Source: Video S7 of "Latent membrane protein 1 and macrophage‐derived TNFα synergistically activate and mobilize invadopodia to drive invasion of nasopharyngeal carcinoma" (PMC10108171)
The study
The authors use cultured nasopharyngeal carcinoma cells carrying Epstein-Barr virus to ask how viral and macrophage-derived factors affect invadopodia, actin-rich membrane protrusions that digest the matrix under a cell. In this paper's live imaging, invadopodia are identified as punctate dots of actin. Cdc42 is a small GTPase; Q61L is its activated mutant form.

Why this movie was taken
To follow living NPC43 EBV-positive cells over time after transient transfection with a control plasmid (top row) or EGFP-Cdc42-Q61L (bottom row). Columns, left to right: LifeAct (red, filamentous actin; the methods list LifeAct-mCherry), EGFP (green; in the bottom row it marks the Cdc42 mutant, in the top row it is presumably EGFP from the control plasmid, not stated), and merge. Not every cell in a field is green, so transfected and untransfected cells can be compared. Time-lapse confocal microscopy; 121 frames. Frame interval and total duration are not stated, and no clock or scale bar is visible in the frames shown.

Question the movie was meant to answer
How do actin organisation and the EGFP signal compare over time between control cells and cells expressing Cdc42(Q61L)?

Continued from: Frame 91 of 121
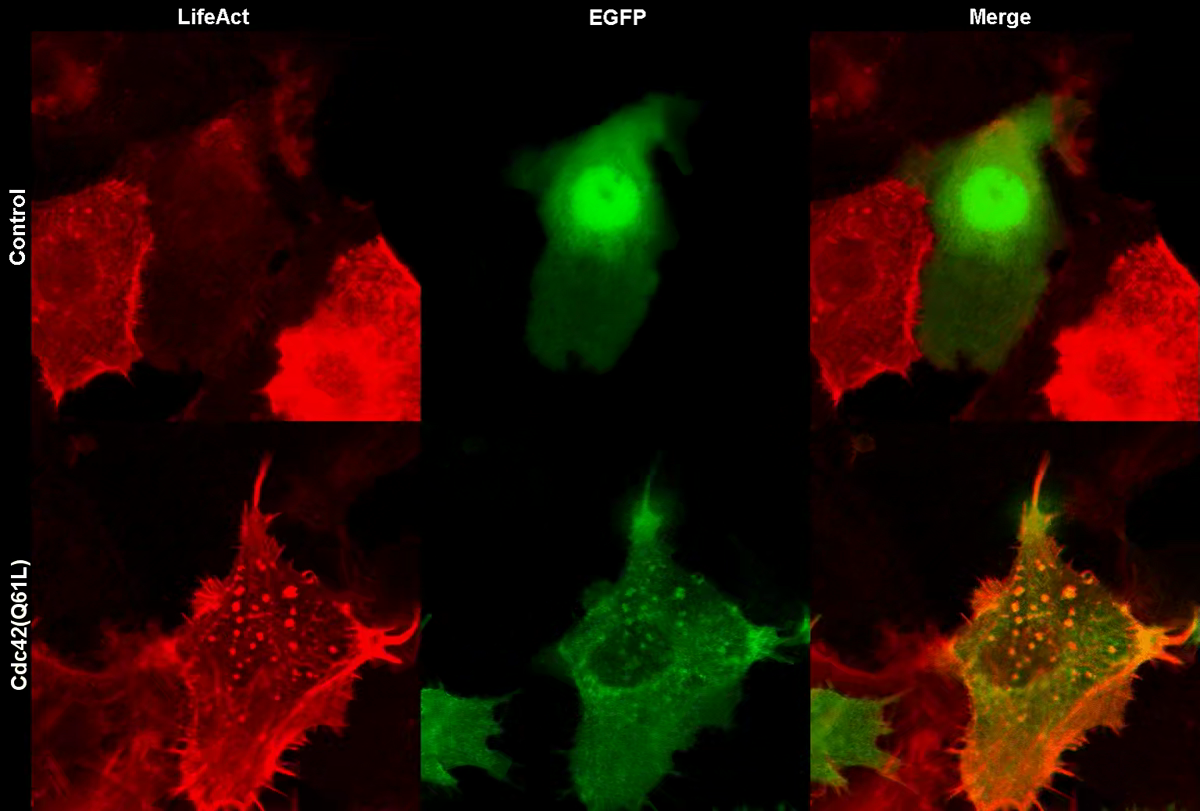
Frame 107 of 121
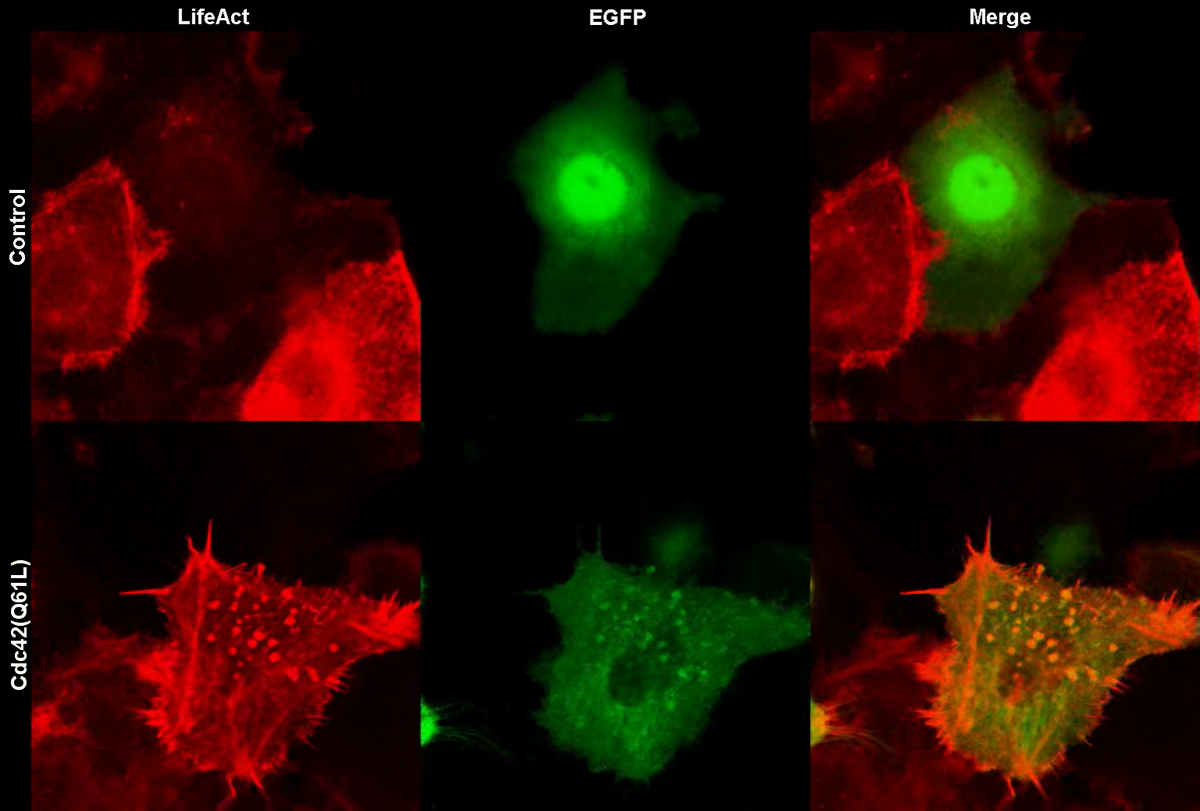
The Cdc42(Q61L) cell swaps one upper protrusion for several while its lower lobe retracts, yet its actin dots remain. The long process gives way by frame 93 to two spiked corners, joined at frame 96 by an actin-lined concave edge that suggests tension. That margin draws down by frame 102 into short spikes, with dots close behind it. The right side then extends, and long bundles line the opposite flank. About twenty-five dots remain, many with EGFP-Cdc42, and roughly two thirds of the brightest dots of frame 91 are still at the same spots. They lie mostly to one side of the nucleus, which again argues that the nucleus does not carry them.

The EGFP-positive neighbour beside the lower lobe shrinks back after frame 99, leaving fine EGFP-containing strands, probably retraction fibres.

The control cell pulls in its tail, losing the notch, and forms a side point. From about frame 105 a small EGFP-containing flap emerges into the free space beyond a dim neighbour, probably the tip of a new lamella passing that cell. A few actin specks lie near the control cell's upper margin, but without EGFP enrichment or a dot cluster.

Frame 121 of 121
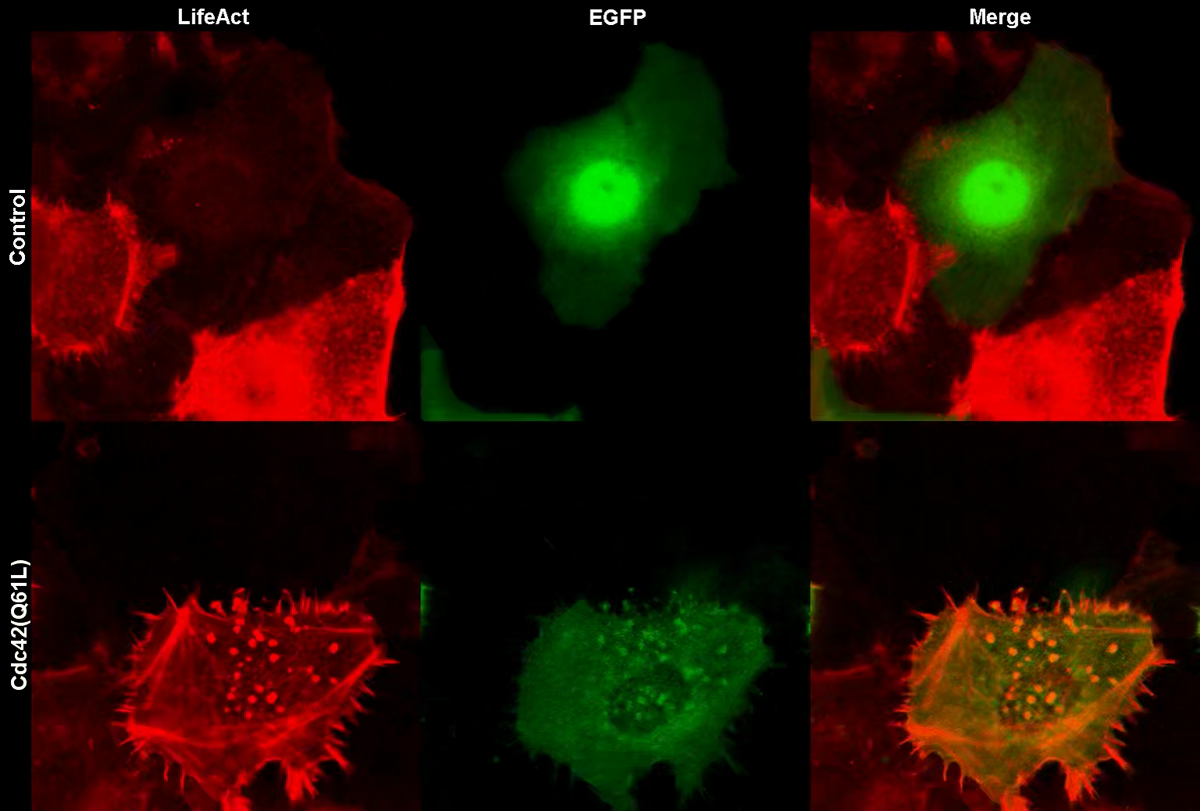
The Cdc42(Q61L) cell withdraws its right-hand arm and pulls into a compact, cable-braced polygon, still without losing its dot cluster. The arm thins by frame 112 and is drawn in by 116, while the opposite flank spreads out. Long bundles then frame the corners and lower side, suggesting renewed contraction. A long upper spike stands out from frame 115 and is gone by 121. As the upper margin draws down, dots and knobbed stalks with EGFP-Cdc42 are left on or just beyond it, as expected if they are attached to the matrix. Meanwhile a fresh group of dots appears within the sharp nuclear shadow, on the far side of the cluster.

The control cell's flap broadens by frame 110 into a large, smooth lobe that keeps spreading, and its tail narrows; EGFP stays diffuse and no dot cluster forms.

Across the movie, active Cdc42 accompanies a persistent cluster of actin dots beneath a restless edge, but the cluster is renewed: single dots last tens of frames and barely move, and none seen at frame 1 could be followed past frame 60. However, each condition rests on one main cell, the control's LifeAct is weak and falls by about half, which could hide faint dots, and matrix digestion was not tested.

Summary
Cortical actin shapes the edge of these carcinoma cells and can also build invadopodia. Cdc42 normally cycles on and off; Q61L holds it GTP-bound. In human fibroblasts this mutant mainly drives broad lamellipodia and stress fibres, while fast-cycling Cdc42 gives filopodia (PMC6678527). The frame interval is not given, so times are frame numbers; every sixth frame is a repeat, so pauses there are not biological.

At frame 1 the Cdc42(Q61L) cell already had spikes, bundles and about twenty actin dots, many containing EGFP-Cdc42. It then repeatedly changed shape: elongated and bundled by frame 32, crossed by a cable at frames 66-71, spreading by 79, extending a long process at 91, and a cable-braced polygon by 121. A dot cluster remained throughout, but its members turned over. Well-tracked dots typically lasted about 35 frames, at most about 80, and moved only about 2% of the cell's width. None from frame 1 was followed past frame 60.

The control cell also moved, forming a forked lobe after frame 74 and a broad lobe by 110. Its EGFP stayed diffuse and bright over the nucleus, and no dot cluster formed.

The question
The movie answers the question clearly for the two main cells, but only partly for the treatments. In the Cdc42(Q61L) cell, actin forms a lasting, renewed dot cluster plus changing spikes and cables. EGFP-Cdc42 marks the edge and is enriched in about two thirds of the dots. In the control, EGFP is diffuse and actin mostly faint and cortical.

The control's LifeAct is weak and falls by about half while its EGFP holds steady, so late dots could be missed. Early on, when it is brightest, almost no dots are found even after correcting for brightness, and a bright vehicle-treated cell in the paper's Video S2 shows no dot cluster either. Dots were present at frame 1, so their onset was missed. Matrix digestion was not tested.

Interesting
1. The cluster shifts with the cell although single dots stay put. Dots tend to appear on the nuclear side and drop out toward the retreating upper margin, some on knobbed stalks (frames 85, 121). Anchorage plus renewal is likely; I am moderately confident. In Video S4 a TNFα-induced invadopodium instead slides sideways while digesting gelatin, so being fixed is not a general rule here. TIRF with cortactin, Tks5 and fluorescent gelatin would test identity and digestion.

2. Cables form and disappear (frames 66-74) while the main dots persist. Q61L could drive both, since it promotes stress fibres in fibroblasts, or contractile actin and dots may be controlled separately. The coexistence is clear; the mechanism is a guess. Blebbistatin or ROCK inhibition, and separately Arp2/3 inhibition with CK-666, should show which structure each pathway supports.

3. Brighter dots tend to last longer, though the link is modest, and small ones vary beneath the nucleus (frames 51-67). Small dots could be precursors, with Cdc42 content marking stage. Confidence is low because focus may contribute. Fast z-stacks with dot tracking, plus FRAP of Cdc42 and actin, would separate turnover from focus.

